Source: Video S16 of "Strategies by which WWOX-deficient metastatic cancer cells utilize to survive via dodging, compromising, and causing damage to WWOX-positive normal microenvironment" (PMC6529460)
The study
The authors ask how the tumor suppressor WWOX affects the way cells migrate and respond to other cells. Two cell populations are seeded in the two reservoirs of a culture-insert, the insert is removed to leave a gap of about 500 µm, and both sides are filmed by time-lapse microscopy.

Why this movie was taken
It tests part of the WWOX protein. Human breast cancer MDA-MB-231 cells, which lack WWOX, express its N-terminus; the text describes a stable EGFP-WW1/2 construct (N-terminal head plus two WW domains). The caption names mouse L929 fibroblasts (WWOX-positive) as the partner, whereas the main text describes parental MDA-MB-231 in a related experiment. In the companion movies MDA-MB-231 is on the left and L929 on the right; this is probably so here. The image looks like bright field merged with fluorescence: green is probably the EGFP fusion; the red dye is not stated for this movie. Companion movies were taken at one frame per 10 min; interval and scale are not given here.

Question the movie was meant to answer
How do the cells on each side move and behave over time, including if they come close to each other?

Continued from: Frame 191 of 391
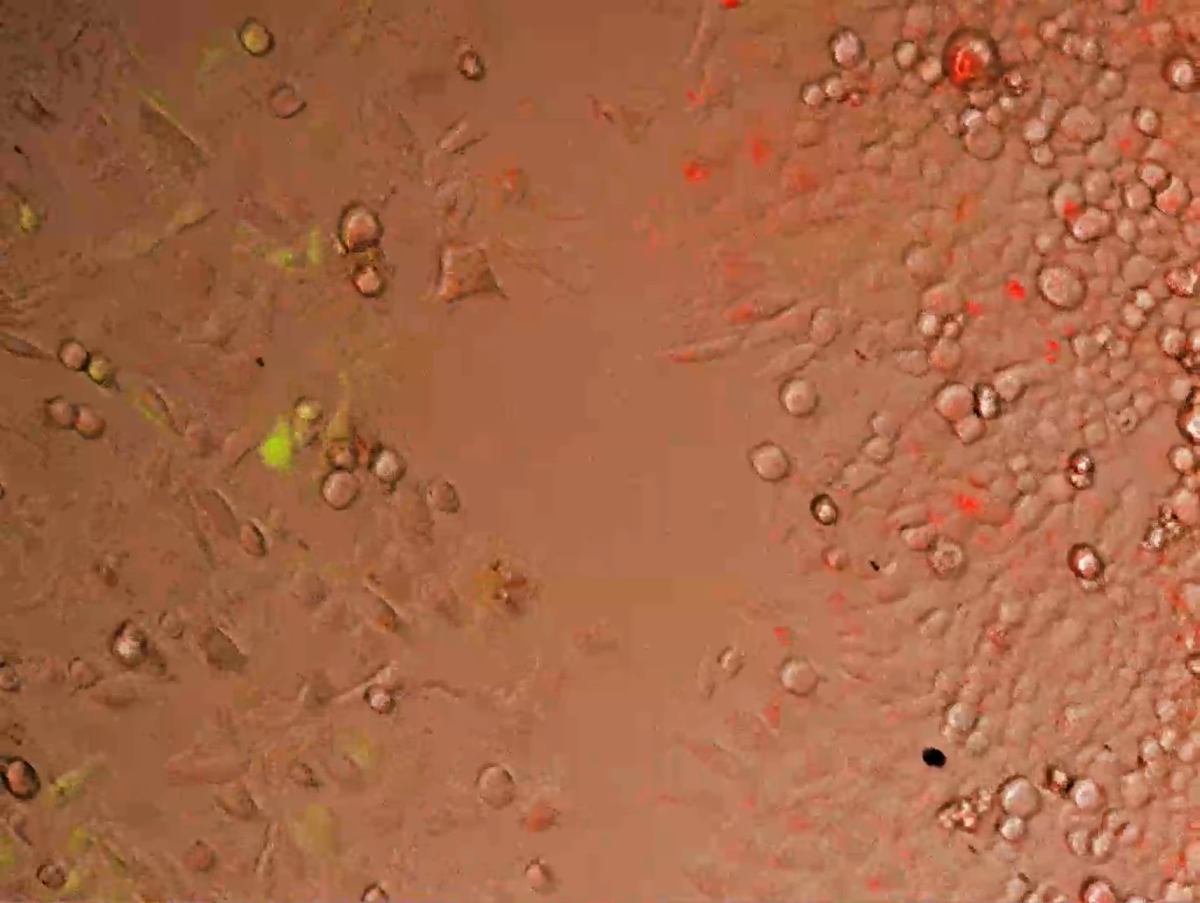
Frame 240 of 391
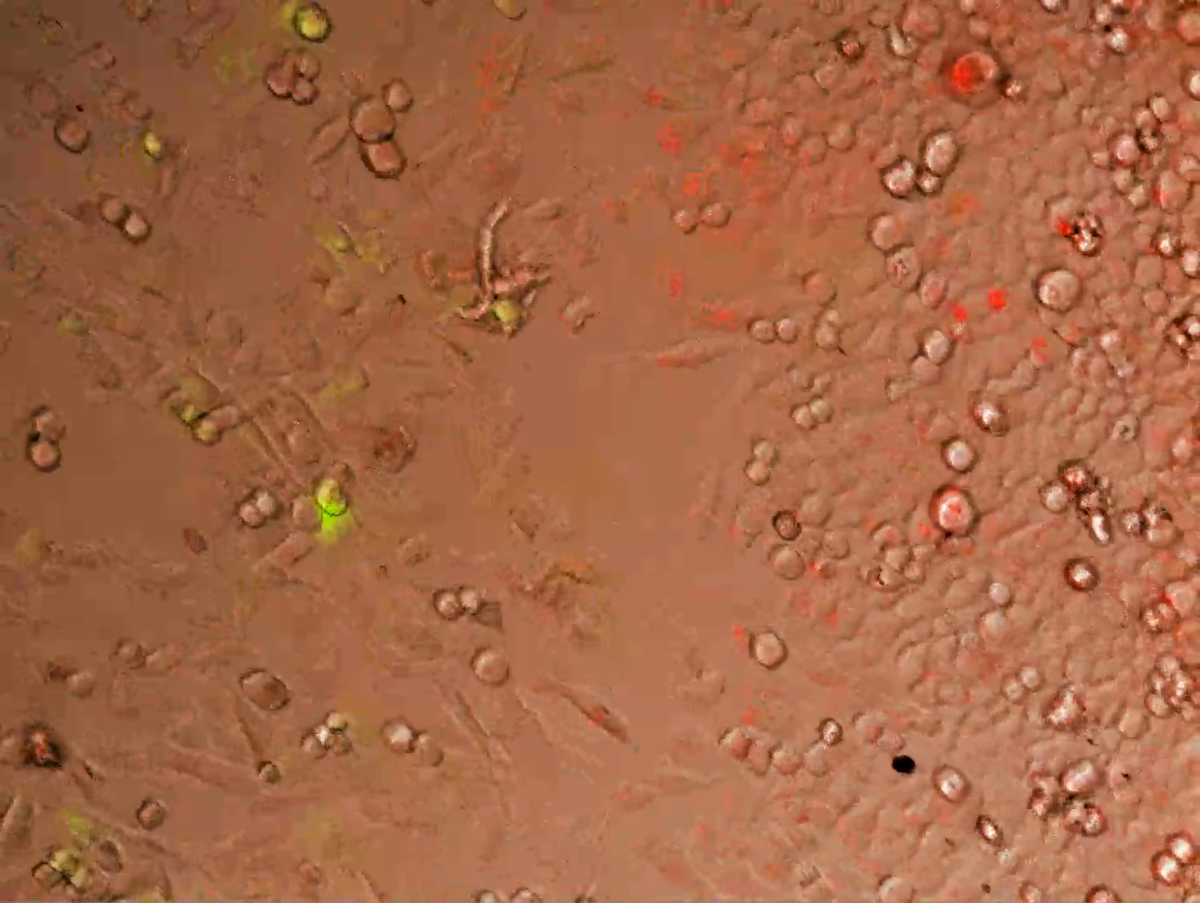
Both populations keep advancing, and the gap shrinks to roughly a cell length at its upper end, where faint flat cells almost bridge it; I cannot resolve a clear contact or any retreat from one. Low on the left, probable MDA-MB-231 cells line up as long spindles pointing into the gap, consistent with polarized crawling.

EGFP cells take part. The weakly EGFP-positive leader flattens broadly and moves forward, so "stays put" held only earlier. The strongest EGFP cell shifts gapward, ending as a round body over a flat bright one, a division or an overlapping neighbour. The angular front cell rounds into a sphere, then gives way to a tangled group with an EGFP cell and a curved process, perhaps abnormal division or neighbours converging. In the edge cluster, one body turns granular, possibly dying.

Opposite, probable L929 margin cells divide into pairs while others stay elongated gapward. Many clustered cells respread, though blebbed, probably dying cells remain deeper, where a dye-marked sphere rounds up undivided.

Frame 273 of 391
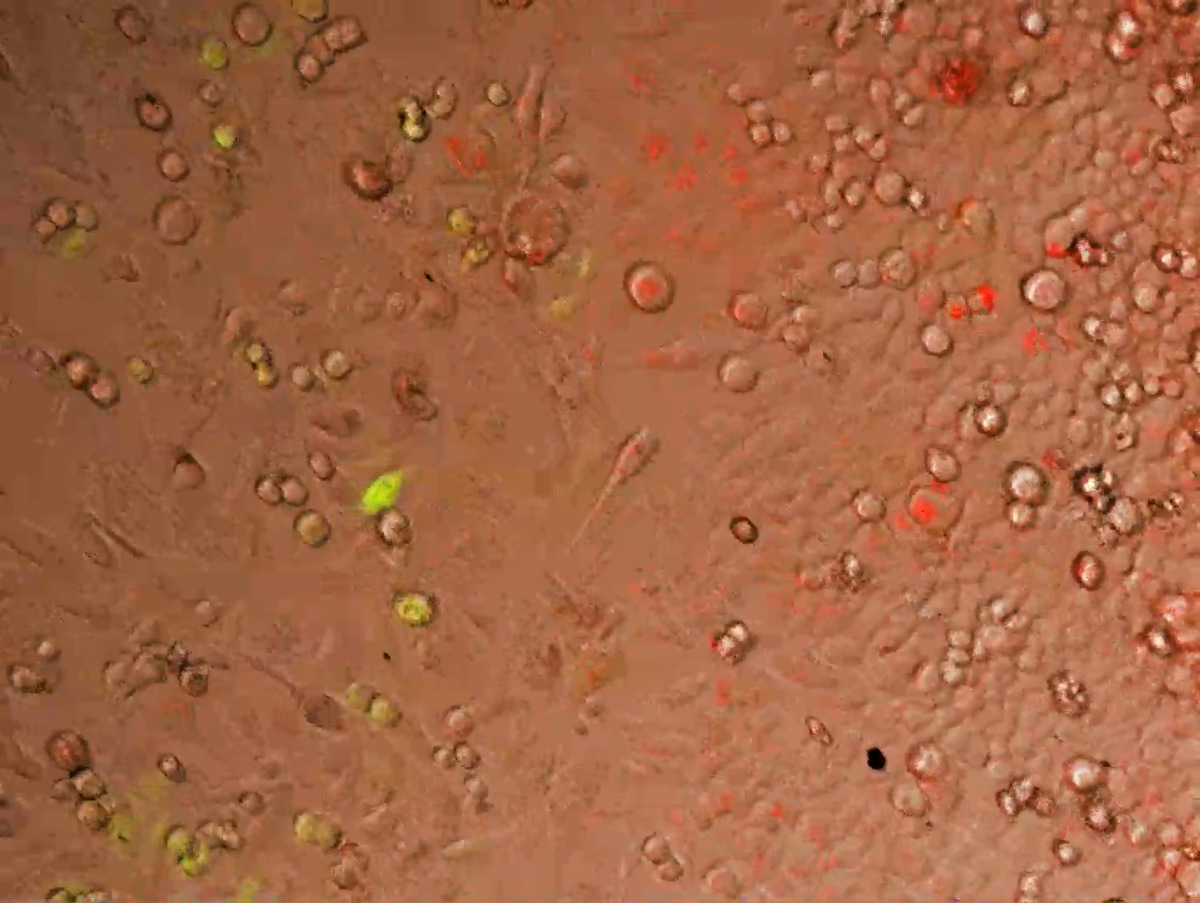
The two populations now close most of the gap, and their fronts nearly meet in its upper part, where a long flat cell stretches toward the dense sheet midway through the interval. I still cannot resolve a definite contact, so neither mixing nor avoidance is established. Facing it, a dye-marked spindle at the very edge of the probable L929 sheet points back at the probable MDA-MB-231 cells; its thin tip shortens somewhat as the fronts close. Lower, another cell moves gapward trailing a long tail, as expected when actin-driven advance outpaces rear release.

The strongest EGFP cell creeps gapward and elongates, and the weakly EGFP-positive leader stays flat among the foremost cells, so the fragment remains compatible with polarized migration. The round body over the strongest cell separates or disappears early, favouring a neighbour over division. Lower, a dim, flat EGFP cell rounds and becomes a touching pair, a clear mitotic sequence.

The tangled group gives way to a large granular cell, and a dye-marked sphere appears in the gap, both of uncertain fate. In the sheet, the upper dye-marked sphere collapses irregularly, probably dying, while the deeper one becomes lobed and then flattens, suggesting it survives.

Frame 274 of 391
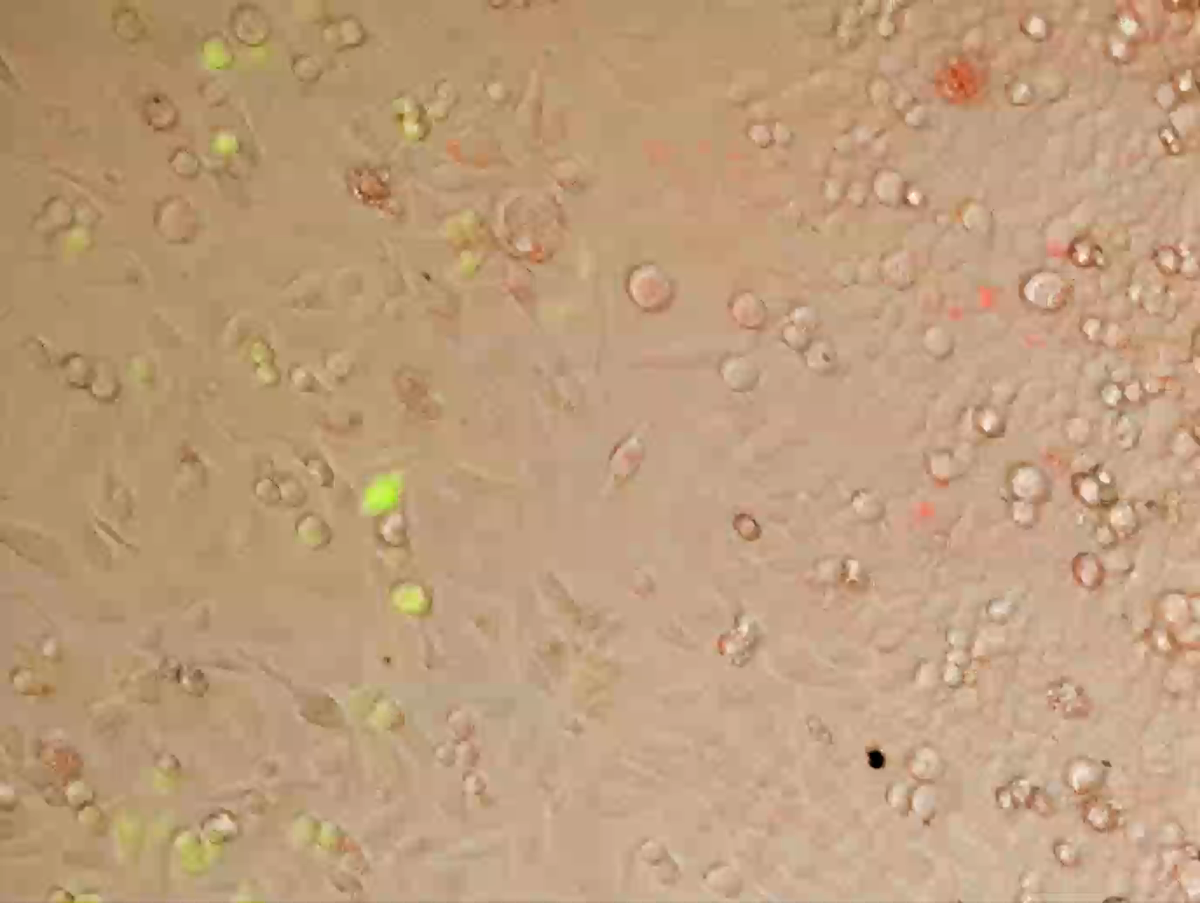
Little happens within this single step, but both populations remain adherent and polarized where they looked empty before. Flat, elongated cells lie among the round ones on the probable MDA-MB-231 side and occupy much of the lower gap, so the fronts there may be closer than I described, although cell borders are too faint to show contact or mixing. The whole image changes display level here, with the empty gap shifting as much as the cells, so weaker dye or stronger EGFP in this frame is not a cell response.

The gap cell I described with a long tail is now a short, tapered spindle. Its rear may have released, but the display change could equally have hidden a thin tail, so one frame cannot tell. The strongest EGFP cell holds its position.

A dye-marked sphere behind the cancer-cell front is now granular and ragged, favouring death, whereas the one in the gap stays smooth and intact. Near the lower edge of the probable L929 sheet, a round pair is now three bodies, consistent with one more division.

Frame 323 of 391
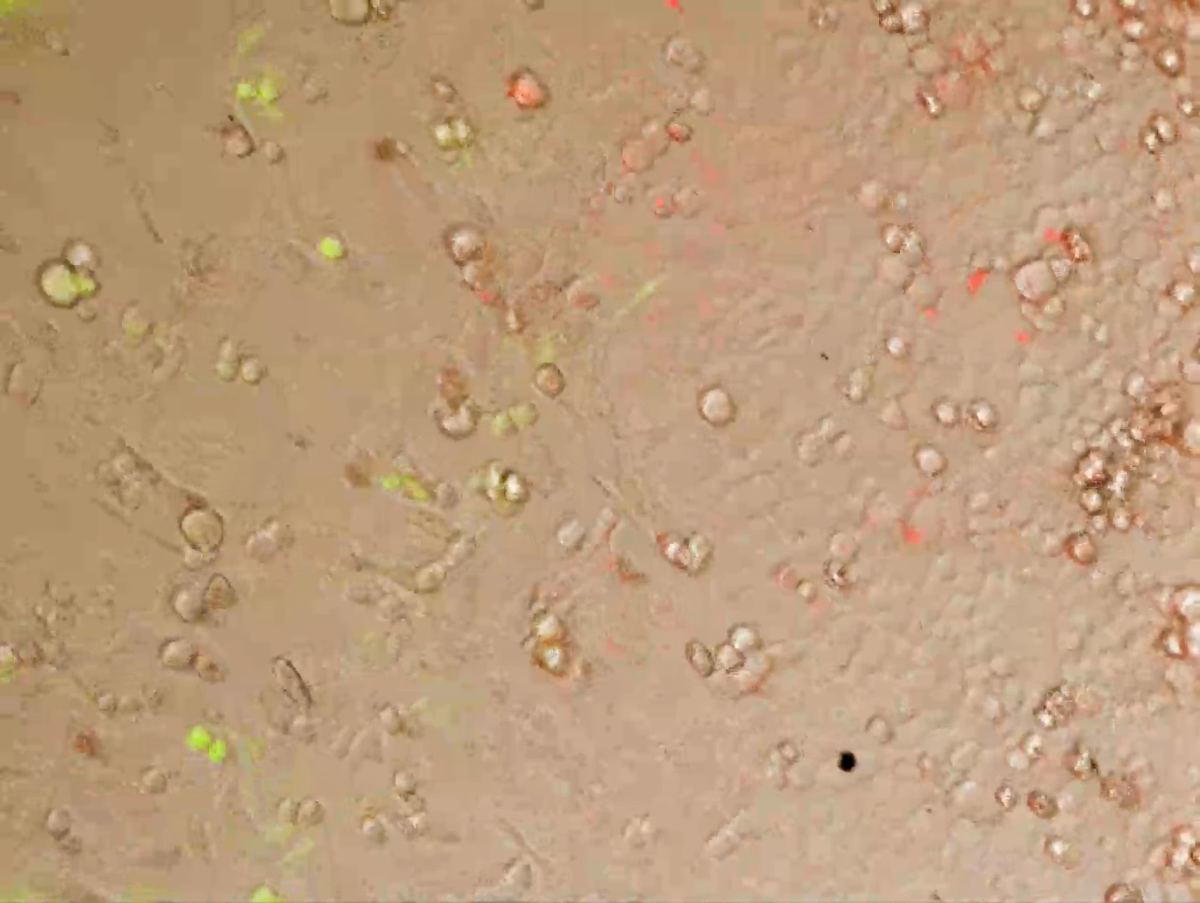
The gap has essentially closed in its upper and middle parts: flat, probable MDA-MB-231 cells now lie against or within a cell width of the probable L929 sheet. A weakly EGFP-positive spindle is among the foremost, pointing at the sheet late in the interval, and a long, thin cell or process reaches a rounded group at its margin. Contact is therefore likely, and the cells there mostly stop rather than recoil; no EGFP cell is seen inside the sheet. Borders are too blurred to exclude mixing.

The long-followed, weakly EGFP-positive leader fares differently. Having come up to the lower front as a flat cell, it rounds into a smooth sphere, then breaks within about ten frames into a lobed, granular group and begins to edge back. It may be dividing abnormally or, more probably, dying; the cause is not visible.

Behind the front, the strongest EGFP cell flattens and dims almost in place, while low on that side a flat, dim one becomes a bright pair, probably daughters. At the sheet's lower margin, a large sphere gives way to a cluster of round cells. Deeper in, granular cells pile up, consistent with crowding and death.

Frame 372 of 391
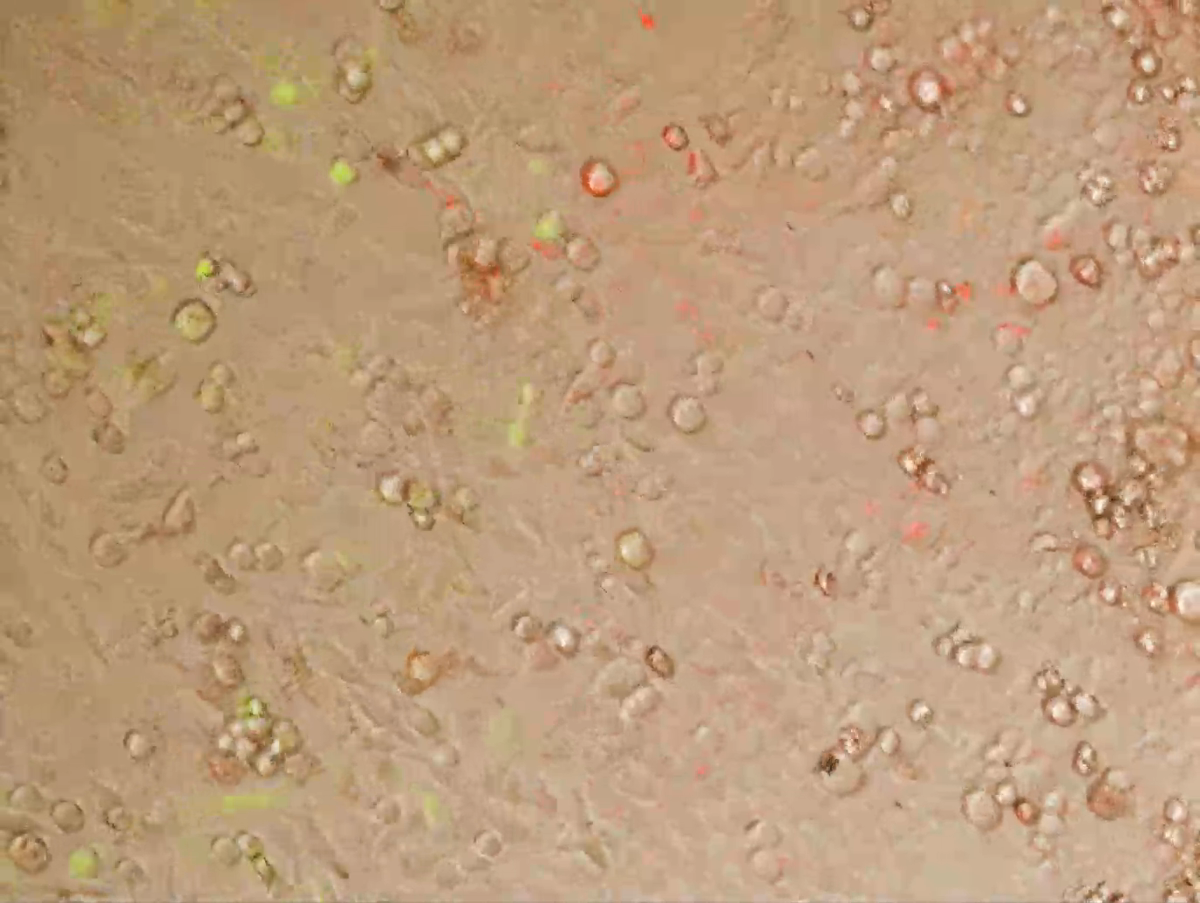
The two populations now form a nearly continuous layer, and where they meet it is the cancer cells that give ground. The granular remains of the weakly EGFP-positive leader move back from the probable L929 sheet by about a fifth of the original gap width, too far for shape change alone; since it is probably dying, its neighbours may be carrying it. A dye-marked sphere on the probable MDA-MB-231 side first advances about three cell widths, then turns back late in the interval. The foremost weakly EGFP-positive spindle also appears to shift back early, although its identity is hard to follow. Meanwhile the cells at the sheet's edge keep drifting gapward, so pushing by the sheet and active retreat are both possible.

Another weakly EGFP-positive cell rounds near the sheet without dividing. No EGFP cell is visible deep in the sheet; mixing by unlabelled cells cannot be excluded. Lower down, flat spindles pack and align, and contact-limited movement and cell division probably both contribute.

Behind the front, a round EGFP cell moves steadily gapward without spreading, while the low, bright EGFP pair flattens and dims, supporting respreading after division. The strongest EGFP cell rounds into a tight cluster. The sheet's lower round cluster disperses, while granular cells persist deeper in.

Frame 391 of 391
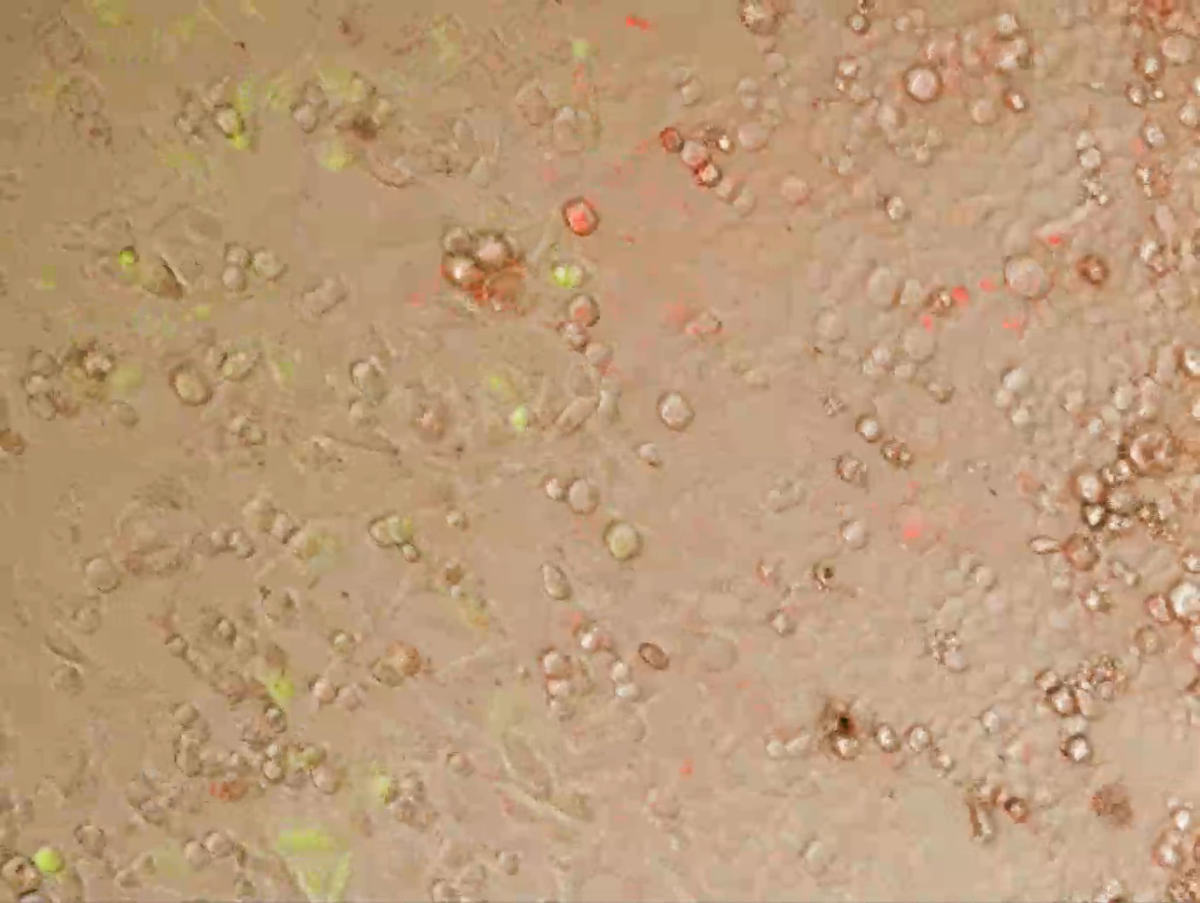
The two populations end the movie as one crowded layer in which cells mostly divide, respread or die in place, while the meeting zone slides slightly, by up to half a cell width, toward the probable MDA-MB-231 side. Sheet-edge cells and front cancer cells shift together and the deep sheet hardly moves, which fits the sheet pushing at least as well as active retreat. The foremost weakly EGFP-positive spindle shortens early into two small fluorescent bodies that stay put, either a division or a contracted cell beside a neighbour. The EGFP cell beside the dye-marked sphere becomes a touching pair, probably daughters, and the sphere drifts a little farther from the sheet.

Behind the front, two bright, round EGFP cells flatten and dim, and a low one spreads broadly, so the fragment still permits adhesion. The round EGFP cell that was advancing stops. Many unlabelled cells, probably MDA-MB-231, are round, and a tight cluster loosens.

In the sheet, a smooth round group turns granular and the lower group fragments, favouring death. EGFP cells reach the meeting zone but none is seen deep in the sheet. This fits stopping and being held or pushed back at contact, but without a control the movie cannot attribute that to the WWOX fragment.

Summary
Two populations facing a cell-free gap filled it through migration and division. Frame numbers are the only sure clock; at the companion movies' 10 min per frame, the movie would span about 65 h. Both sides advance almost from the start. The dense sheet, probably L929, creeps forward as a cohesive margin while many edge cells round, divide and respread (clear at frame 84). The probable MDA-MB-231 cells advance individually and faster; a weakly EGFP-positive cell leads for much of the time. The gap shrinks to about two-thirds of its width by frame 85, 40% by frame 133, and a few cell widths or less by frame 193. By about frame 240 the fronts nearly meet, with the cancer side having covered roughly 60% of the distance. By frame 323 contact is likely. Afterwards the sheet's edge keeps drifting forward while the cancer front stops and, in places, moves back. EGFP-positive cells crawl, divide and respread, so the WWOX fragment blocks none of these. The system behaves like release from contact restraint followed by crowding.

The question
Partly answered. The cancer cells advance individually, stopping and starting, while the sheet spreads more slowly amid heavy division (frames 49, 84, 134, 240). They touch, probably by frame 323, rather than keep an open gap. There is no general flight, but the meeting zone then slides toward the cancer side. The long-leading EGFP cell rounds, breaks up and moves back about a quarter of the gap (frames 301–391), and a dye-marked sphere advances until about frame 361, then reverses. EGFP cells reach the meeting zone, and none is seen deep in the sheet. In the companion movie with unmodified MDA-MB-231 (Video S3), the L929 sheet crosses the middle of the gap and the cancer cells stay sparse on their own side, so here they hold more ground. Later work from this field reports that the N-terminal WWOX7-21 epitope favours merging and the C-terminal WWOX286-299 epitope repels (PMC8211909); an N-terminal/WW construct would carry the first only. The farther advance fits that, but clear merging is not resolved. Density, uneven EGFP and partner identity also differ or are uncertain, and no EGFP-only control is available.

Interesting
1. A dark particle on the lower sheet travels gapward by over a quarter of the gap by about frame 330, and the sheet's near-margin cells drift the same way while the deep sheet hardly moves. After contact this drift continues as the cancer front gives way. Crowding and division may make the sheet push its neighbours. Confidence is high in the drift, moderate in the cause. Track nuclei on both sides, with and without blocked division in the sheet.

2. One unusually large cell deep in the sheet rounds up by about frame 97 and stays a smooth, undivided sphere to the end, almost 300 frames. Other large, often dye-marked spheres divide late or collapse. It could be polyploid, mitotically arrested, or a cell that engulfed others. Confidence is high in its persistence, low in its nature. Image chromatin, membranes and DNA content live, and compare undyed cultures.

3. EGFP is very uneven between cells, and stays so across divisions. The fragment may be silenced, degraded or costly at high levels. Confidence in the unevenness is high, in the cause low, because rounding also brightens cells and the image display changes at frames 142 and 274. Sort by EGFP, normalise to a second fluorescent protein, and compare migration with EGFP alone.

